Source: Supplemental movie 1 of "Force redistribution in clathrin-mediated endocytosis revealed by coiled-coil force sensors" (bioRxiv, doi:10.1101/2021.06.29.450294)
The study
The authors work in living fission yeast (Schizosaccharomyces pombe). They insert short coiled-coil peptides, whose unfolding forces were calibrated with optical tweezers, into End4p, the yeast homologue of HIP1R. End4p links the plasma membrane to actin filaments at endocytic sites. They then film fluorescently tagged End4p to learn about the force it carries.

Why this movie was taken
It is the reference movie of otherwise wild-type End4p tagged with mEGFP at its C-terminus, with no coiled-coil inserted and no drug treatment described. Single panel, inverted contrast: darker means more End4p-mEGFP signal. Each frame is a maximum projection through whole cells (the general methods give 21 confocal sections, 0.5 µm apart), so depth is lost. The printed clock (minute:second) runs from 00:00 to 05:00; 31 frames imply about 10 s per frame. Scale bar 5 µm.

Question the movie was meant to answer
Where is normal End4p found in the cell, what does its signal look like, and how does it change over time?

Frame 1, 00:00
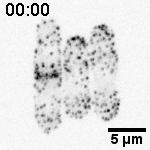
Each of these fission yeast cells is pulling small pieces of plasma membrane inward at many separate endocytic sites, and End4p-mEGFP marks those sites as cortical spots. From other work, End4p binds membrane lipids with its N-terminal domain and reaches actin filaments through its C-terminal THATCH domain (PMC8738963). In its budding yeast homologue Sla2, the central coiled-coil region contacts clathrin light chain (PMC13615978). Branched actin, nucleated by Arp2/3, can therefore pull the membrane inward against high turgor pressure. In earlier work End4p stays at a site for about 40 s (PMC6977972), so this untouched End4p sets the baseline for strains carrying force-sensing inserts.

Endocytosis is polarized here, as expected where the cell is growing or building wall. In the two shorter cells, End4p sites crowd the ends and thin out around the middle, most clearly in the right-hand cell. The middle cell loads one tip more heavily than the other, probably reflecting unequal growth. The longest cell, about 15 µm, concentrates End4p in a band across its middle with fewer, fainter sites toward its ends, which fits cytokinesis or septation, although no septum marker is present. Spots differ in intensity, probably because sites are at different assembly stages, though projection can also stack neighbours. The weak cytoplasmic haze suggests an unassembled End4p pool. Turnover cannot be judged from one frame.

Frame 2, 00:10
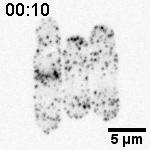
The cells are turning over individual End4p patches within seconds while keeping the same cortical zones active. In 10 s the middle cell has lost an isolated strong patch in its upper half, and the right-hand cell has lost one near its lower end. Meanwhile, a faint site at the lower edge of the right-hand cell's sparse middle has strengthened almost in place, by about half. The disappearances fit coat disassembly returning End4p to the cytoplasm, and the strengthening site fits net End4p recruitment. In other work single End4p molecules stay only 1 to 2 s at a site (PMC6977972), so a steady spot is itself a balance of arrivals and departures. However, a patch can also move several hundred nanometres as it internalizes, so with 10 s gaps in crowded regions, many spots cannot be matched one to one.

The middle cell's heavily loaded tip and the longest cell's midzone band both persist, although the band has reshuffled internally: two strong patches beside it have faded and one edge has intensified. Polarity therefore outlasts its individual sites, probably because cortical cues and local membrane delivery keep seeding new ones there.

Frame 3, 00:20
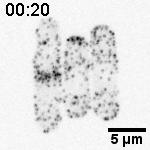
The cells are cycling individual endocytic sites through loading and unloading of End4p while the zones that host them stay put. Within 10 s the middle cell loses its strongest patch near the lower end, while a moderate site about 1.7 µm away gains signal. The right-hand cell loses the strong patch at its upper tip. At the lower edge of that cell's sparse middle, the site that strengthened in the last interval is now a weaker spot displaced by roughly 0.3 µm. This fits a coat internalizing and beginning to disassemble, though a neighbour replacing it would look the same. In other work fission yeast coats move about 0.2 µm inward before scission (PMC6908435), so a shift of this size is plausible.

Neighbouring sites are therefore out of phase, as expected if each assembles its own coat and actin. A few weak sites appear at the upper border of the right-hand cell's sparse middle, so that region is probably under-seeded rather than incompetent for endocytosis.

The longest cell's midzone band is now less dominated by one intense edge, probably as overlapping sites there turn over, while the middle cell's upper tip stays heavily loaded.

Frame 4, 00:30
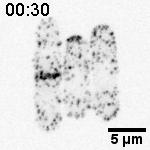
The longest cell is concentrating endocytosis more tightly at its midzone. In 10 s its loose, gapped band narrows along the cell axis from about 1.3 to 0.9 µm at half its height, and becomes a nearly continuous, stronger line. It still spans the cell's width, so what tightened is the placing of loaded sites along the axis. Probably the outlying sites disassembled while sites near the division plane loaded End4p together. This strengthens the cytokinesis reading, but chance overlap of out-of-phase sites could look the same, so persistence will be the test.

Elsewhere turnover continues. In that cell's upper half, one strong patch is gone and two others now sit at opposite flanks. In the middle cell, a moderate, elongated patch on the flank facing the longest cell has become compact and strong in place, consistent with continued recruitment, while its heavily loaded tip loses patches from one shoulder. The right-hand cell's weak mid-region sites have largely disappeared, so the occasional sites there are short-lived too.

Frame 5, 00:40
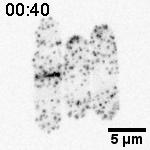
The longest cell keeps its endocytic sites concentrated at the midzone while individual sites within the band load and unload End4p. The band passes its first persistence test: it has narrowed slightly again, to roughly 0.8 µm deep at half its height, and still reaches both flanks. Its left third has faded, however, leaving a separate edge patch and a dense line over the rest, so the sites there are not all loading in step as I suggested. Persistence on one plane favours division-site membrane traffic, though without a septum marker cytokinesis remains an inference.

The middle cell's compact flank patch, strong 10 s ago, is now weaker and broader at almost the same place. This fits End4p leaving as the coat internalizes and disassembles, or a neighbour appearing beside it. That cell's tip cap has lost its right shoulder while its left shoulder gains sites. The right-hand cell's lower-tip arc fades as a site farther up that flank strengthens, while its middle stays sparse.

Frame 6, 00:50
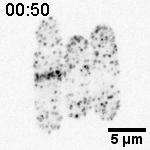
The longest cell holds endocytosis at its midzone while the sites within the band turn over. The dense line has broken into clumps spread over roughly 1 µm along the cell axis, one intense near the right flank, and the faded left third has regained signal. The tightening I described at 00:30 and 00:40 therefore looks like a fluctuation in which sites were loaded, not progressive compaction. The plane itself persists, still favouring division-site traffic. Some sites may also be internalizing away from that plane, but they cannot be tracked here.

The middle cell's tip shows the same logic: its dense left crescent has thinned while sites reappear on the right shoulder, so the tip domain outlasts its patches. Near that cell's lower end, a moderate patch has strengthened almost in place, consistent with continued End4p recruitment before disassembly. The longest cell's strong upper-flank pair has faded, and the right-hand cell's middle remains sparse.

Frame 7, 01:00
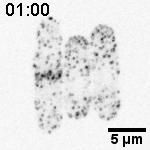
The cells keep sites at different stages side by side: some hold End4p through the whole interval while others gain or lose it. In the right-hand cell's upper half, a neighbouring pair of patches stays in place at similar strength. In its lower half, a strong elongated patch disappears and two nearby ones fade while a flank site strengthens. Patches that persist at one spot over 10 s fit lifetimes of tens of seconds, although replacement between frames cannot be excluded.

The middle cell's strong lower-end patch is now broader and about 0.2 µm farther from the tip. Coat internalization could do this, as could a neighbour loading beside it.

In the longest cell, the midzone loses its most intense clump, and several moderate ones now share the signal in the same zone, so the zone again outlasts its brightest sites. One patch at that cell's upper tip strengthens markedly, so its ends remain competent for endocytosis even though most sites are at the middle.

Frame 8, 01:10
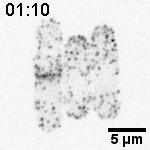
The longest cell again gathers endocytosis into a narrow line at its midzone, on the same plane as at 00:30 and 00:40. In 10 s the separate intense clumps give way to a thinner, more even line reaching both flanks, about 0.8 µm deep at half its height, with looser sites above it, mainly on the right. This return supports a fixed zone whose loaded sites fluctuate, but it does not show that they load together, because independent sites in such a zone would line up now and then by chance. Probably new sites load at the division-plane membrane while older ones internalize or disassemble.

The strong patch at that cell's upper tip is now weaker and lies about 0.3 µm inward, which fits a coat internalizing and shedding End4p after its earlier gain, though a replacement cannot be excluded.

Loading continues elsewhere: several patches strengthen in the middle cell's upper half while its strong flank patch weakens. In the right-hand cell, one patch on the upper right flank becomes intense as the neighbouring pair that had held steady fades, so those sites turn over too.

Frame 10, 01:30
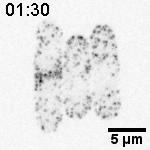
The longest cell keeps endocytosis centred on its midzone, but more sites now load End4p along the adjoining flanks. Ten seconds after 01:10 the line still held, with an intense clump in its left third. By 01:30 it has broken into separable patches, while a file of sites reaches nearly 2 µm below the plane on the left flank and others climb the right flank above it. The left file was already beginning at the intermediate time, so it probably reflects newly loaded sites rather than coats drifting outward. The intense patch now lies about 0.6 µm below the earlier clump; internalization or replacement could explain that. The band still spans the cell's width. In other dividing fission yeast, endocytosis occupies the rim of the division plane and the cortex within about 2 µm of it (PMC4833314), which is the pattern here.

The middle cell's prominent upper-half sites fade within 10 s, while a cluster on the flank facing the right-hand cell strengthens and persists. The right-hand cell's intense upper-flank patch weakens, then is gone from its original place by 20 s, consistent with coat disassembly. Its middle stays sparse.

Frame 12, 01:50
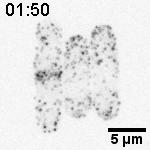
The longest cell keeps its midzone loaded with End4p while the flank sites beside it unload, so the spread at 01:30 was a brief burst around a fixed zone. The left-flank file below the plane first breaks into weaker patches, then is almost gone by 20 s, about as fast as coats are expected to disassemble. The band now has a dense left cluster and a strong right edge with weaker signal between them, and it still reaches both flanks.

A patch at that cell's lower tip stays put for 10 s, then lies about 0.2 µm inward at 20 s. Holding and then moving fits assembly followed by internalization, though a replacement remains possible.

The middle cell's cluster facing the right-hand cell, which I described as persisting, thins within 10 s and has dispersed by 20 s. The right-hand cell loads a strong patch at the upper border of its sparse middle and gathers sites at its lower tip, so established domains keep being reused.

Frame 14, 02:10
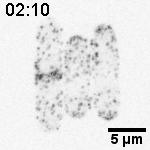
The right-hand cell is redistributing endocytic sites within its upper half, crowding the flank facing the middle cell while its centre empties. One patch on that flank strengthens within 10 s and is still strong in almost the same place at 20 s, which fits a site recruiting End4p before internalization, though a successor at the same spot is possible. The strong patch just below it, at the border of the sparse middle, weakens, consistent with disassembly. At the lower tip, the gathered sites spread into a broad cap that persists, so this domain also outlasts individual coats.

In the middle cell, the tip's separate strong patches give way to a thinner, more even arc, probably newer sites still close to the plasma membrane.

The longest cell keeps its midzone band reaching both flanks, with the right half thickening. A file of sites now loads on the left flank above the plane, so flank bursts recur around this fixed zone. Its lower-tip patches fade over 20 s, as expected for unloading coats.

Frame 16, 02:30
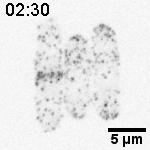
The right-hand cell shifts much of its End4p loading from one flank back to its upper tip. The crowded patches on the flank facing the middle cell fade within 10 s and remain only as scattered, weaker sites at 20 s, as expected for coats disassembling. Meanwhile the tip fills into a broad cap. End4p released from old coats could supply new ones, but this movie cannot trace molecules between sites. A few patches also appear in the sparse middle, again showing that region can host endocytosis.

The longest cell keeps its midzone band across the cell's full width. Its left cluster intensifies at 10 s, then signal evens out into several clumps as the left-flank file above it fades. A site just below the band, moderate at 02:10, more than doubles its End4p in place within 10 s, and only a weaker spot about 0.4 µm away remains at 20 s. Loading in place, then displacement with loss, fits recruitment followed by internalization, or replacement.

The middle cell's thin tip arc regains a compact strong cluster, while its lower half loses sites.

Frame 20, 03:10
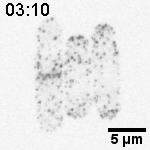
The longest cell keeps reloading End4p onto one midzone plane. Sites first scatter to about 2 µm deep along the cell axis, with strong patches just above the plane at 02:50. They then settle by 03:10 into a thin, fairly even line reaching both flanks, while a file of sites loads on the right flank above it. This repeats the lines at 00:30 and 01:10 without clear periodicity, so division-site traffic remains the best inference.

The middle cell offers an unusually clear patch history. A moderate site on its lower flank facing the right-hand cell gains nearly 80% in signal almost in place between 02:30 and 02:50, then falls to about a quarter of that within 10 s. Gradual recruitment followed by quick loss fits coat assembly and disassembly. That cell's tip cluster disperses, then new sites form a dense peripheral line that splits into two clumps.

The right-hand cell's middle never holds more than one or two weak or moderate sites at a time and these keep changing place, while both tips stay loaded.

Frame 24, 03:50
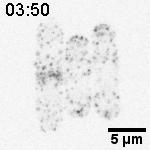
The longest cell keeps its midzone plane loaded while endocytic sites spread to both sides of it, so the thin line is again only a passing state. The line densifies toward the right flank at 03:20 and is still recognizable at 03:30. By 03:40 it loosens to about 1.3 µm deep at half its height, with weaker sites spread over more than 2 µm, and by 03:50 it has split into a left cluster and a stronger centre-right one, with separate patches above. Internalization could carry coats a few tenths of a micrometre, so the wider spread probably also needs new sites on adjoining membrane.

In the middle cell, a moderate lower-tip site at 03:30 gains about 60% in place to become intense at 03:40. At 03:50 it still holds about four fifths of that signal, roughly 0.25 µm farther inward. Recruitment in place and then inward movement is what a coat should do as it loads and internalizes. The cell's upper-tip sites extend deeper, then give way to a peripheral arc of small patches, probably young sites. The right-hand cell confines its strongest upper loading to the tip cap, where a shoulder patch persists for 10 s, while its lower-tip cap thins.

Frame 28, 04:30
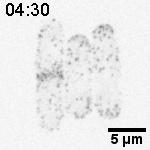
The longest cell regathers End4p onto its midzone plane and then lets it spread again. The split clusters at 03:50 merge into a continuous band by 04:10, sharpen to a thin line at 04:20, then loosen by 04:30 as sites load above its right half. This is again a fluctuation around a fixed zone. The line still reaches both flanks, but that says little about the contractile ring. In other fission yeast work the ring takes about 19 min to close (PMC7661037), and endocytosis stays mostly at the outer rim of the division plane while it does (PMC4833314), so an unchanged width does not argue against division.

In the middle cell, the lower-tip patch that had shifted inward is gone by 04:00, supporting its reading as a coat nearing disassembly. Of two strong neighbours in that cell's upper half at 04:00, one is largely lost within 10 s and the other holds until 04:10, then goes, so adjacent sites run on separate clocks.

The right-hand cell loads a cluster on its lower flank, which fades within 20 s, while its lower-tip cap refills and its middle stays sparse.

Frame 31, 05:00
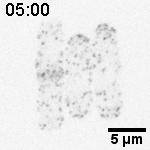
The three cells finish five minutes with their endocytic zones where they began, although individual sites have been replaced repeatedly. In the longest cell, the midzone spreads to roughly 2 µm deep by 04:40. A strong site or small group loads End4p in its left third by 04:50 and largely holds it at 05:00, while the intense right side unloads into weaker scattered patches. The band still reaches both flanks, so division-site traffic remains an inference, without visible constriction.

In the middle cell, two strong upper-half patches vanish within 10 s and the file on the lower flank facing the right-hand cell breaks up, as expected from coat disassembly. Its tip refills as a dense cap, then separates into apex and shoulder patches. The right-hand cell keeps both tips active, with only a few sites entering its sparse middle.

Normal End4p therefore appears as short-lived cortical patches within longer-lasting zones. The movie shows this turnover, but not the force End4p carries.

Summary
Fission yeast cells internalize plasma membrane at many small cortical sites. From other work, End4p couples the coat and membrane at each site to branched actin, which pulls inward against turgor; End4p stays at a site for about 40 s, while single molecules exchange in 1 to 2 s (PMC6977972). Here End4p-mEGFP sites load and unload within tens of seconds, while the zones that host them last all five minutes. The two shorter cells favour their ends and keep a sparse region between them (00:00 to 05:00). The longest cell concentrates sites on a midzone plane, which sharpens into a line 0.8–0.9 µm deep at half height (00:30–00:40, 01:10, 03:10, 04:20) and loosens to about 1.3 µm (00:20, 03:40, 04:40), with outlying sites up to about 2 µm away (01:30). The band always reaches both flanks. Division-site traffic is plausible, but this marker cannot show whether the ring constricts, because endocytosis stays mostly at the rim of the division plane during constriction (PMC4833314). A middle-cell patch gained nearly 80% in signal from 02:30 to 02:50 and had mostly vanished 10 s later. Total signal falls steadily to about 40% of its start, probably through photobleaching, so late fading is not evidence of slower endocytosis.

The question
The movie answers location and appearance clearly, and dynamics partly. Normal End4p forms discrete spots of unequal strength at the cortex, over a faint cytoplasmic haze. The spots crowd the tips of the shorter cells and the midzone of the longest (00:00, 00:40, 02:30). Individual spots appear, strengthen and disappear within one to a few frames, while their zones persist (compare 00:00, 01:30 and 05:00). Outside the band, about a third of bright spots have a partner within 0.2 µm in the next frame; after 20 s matches are no commoner than between frames minutes apart. No large bright body persists, unlike the companion movie of the strain with cc-11pN before THATCH, where large condensates stay visible for all five minutes. Shifts of 0.2–0.3 µm fit internalization, since coats move about 0.2 µm inward before scission (PMC6908435), but 10 s sampling and projection leave replacement possible. Exact lifetimes, inward movement and force therefore cannot be measured here, nor can spots be assigned to stages without coat or actin markers.

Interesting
1. The longest cell keeps many endocytic sites along its flanks and ends while its midzone is loaded: only about 30% of its signal lies within 0.9 µm of the plane. In other work, active endocytic sites shift from growing tips to the equator during cytokinesis (PMC4833314), so this cell may be entering or leaving that state. The observation is firm; the stage is a guess. Ring (Rlc1), septum and spindle-pole markers would stage it.

2. The midzone alternates between thin line and loose band without obvious periodicity, and its width in one frame does not predict the next. Independent sites are enough to explain this: in a simple simulation, 15 to 40 of them vary in width about as much under most settings tried. Partly coordinated bursts are not excluded. Imaging the division plane end-on every second would separate these.

3. The sparse regions of both shorter cells lie about 1 µm from the cell midpoint toward the lower tip, and a few sites still form there. The upper halves carry about 1.5 times the signal of the lower. Cortical cues may limit seeding around an off-centre region, perhaps reflecting unequal growth history. Position is fairly certain; cause is not. Birth-scar staining, growth tracking, and polarity mutants such as *tea1Δ* or *pom1Δ* would test this.

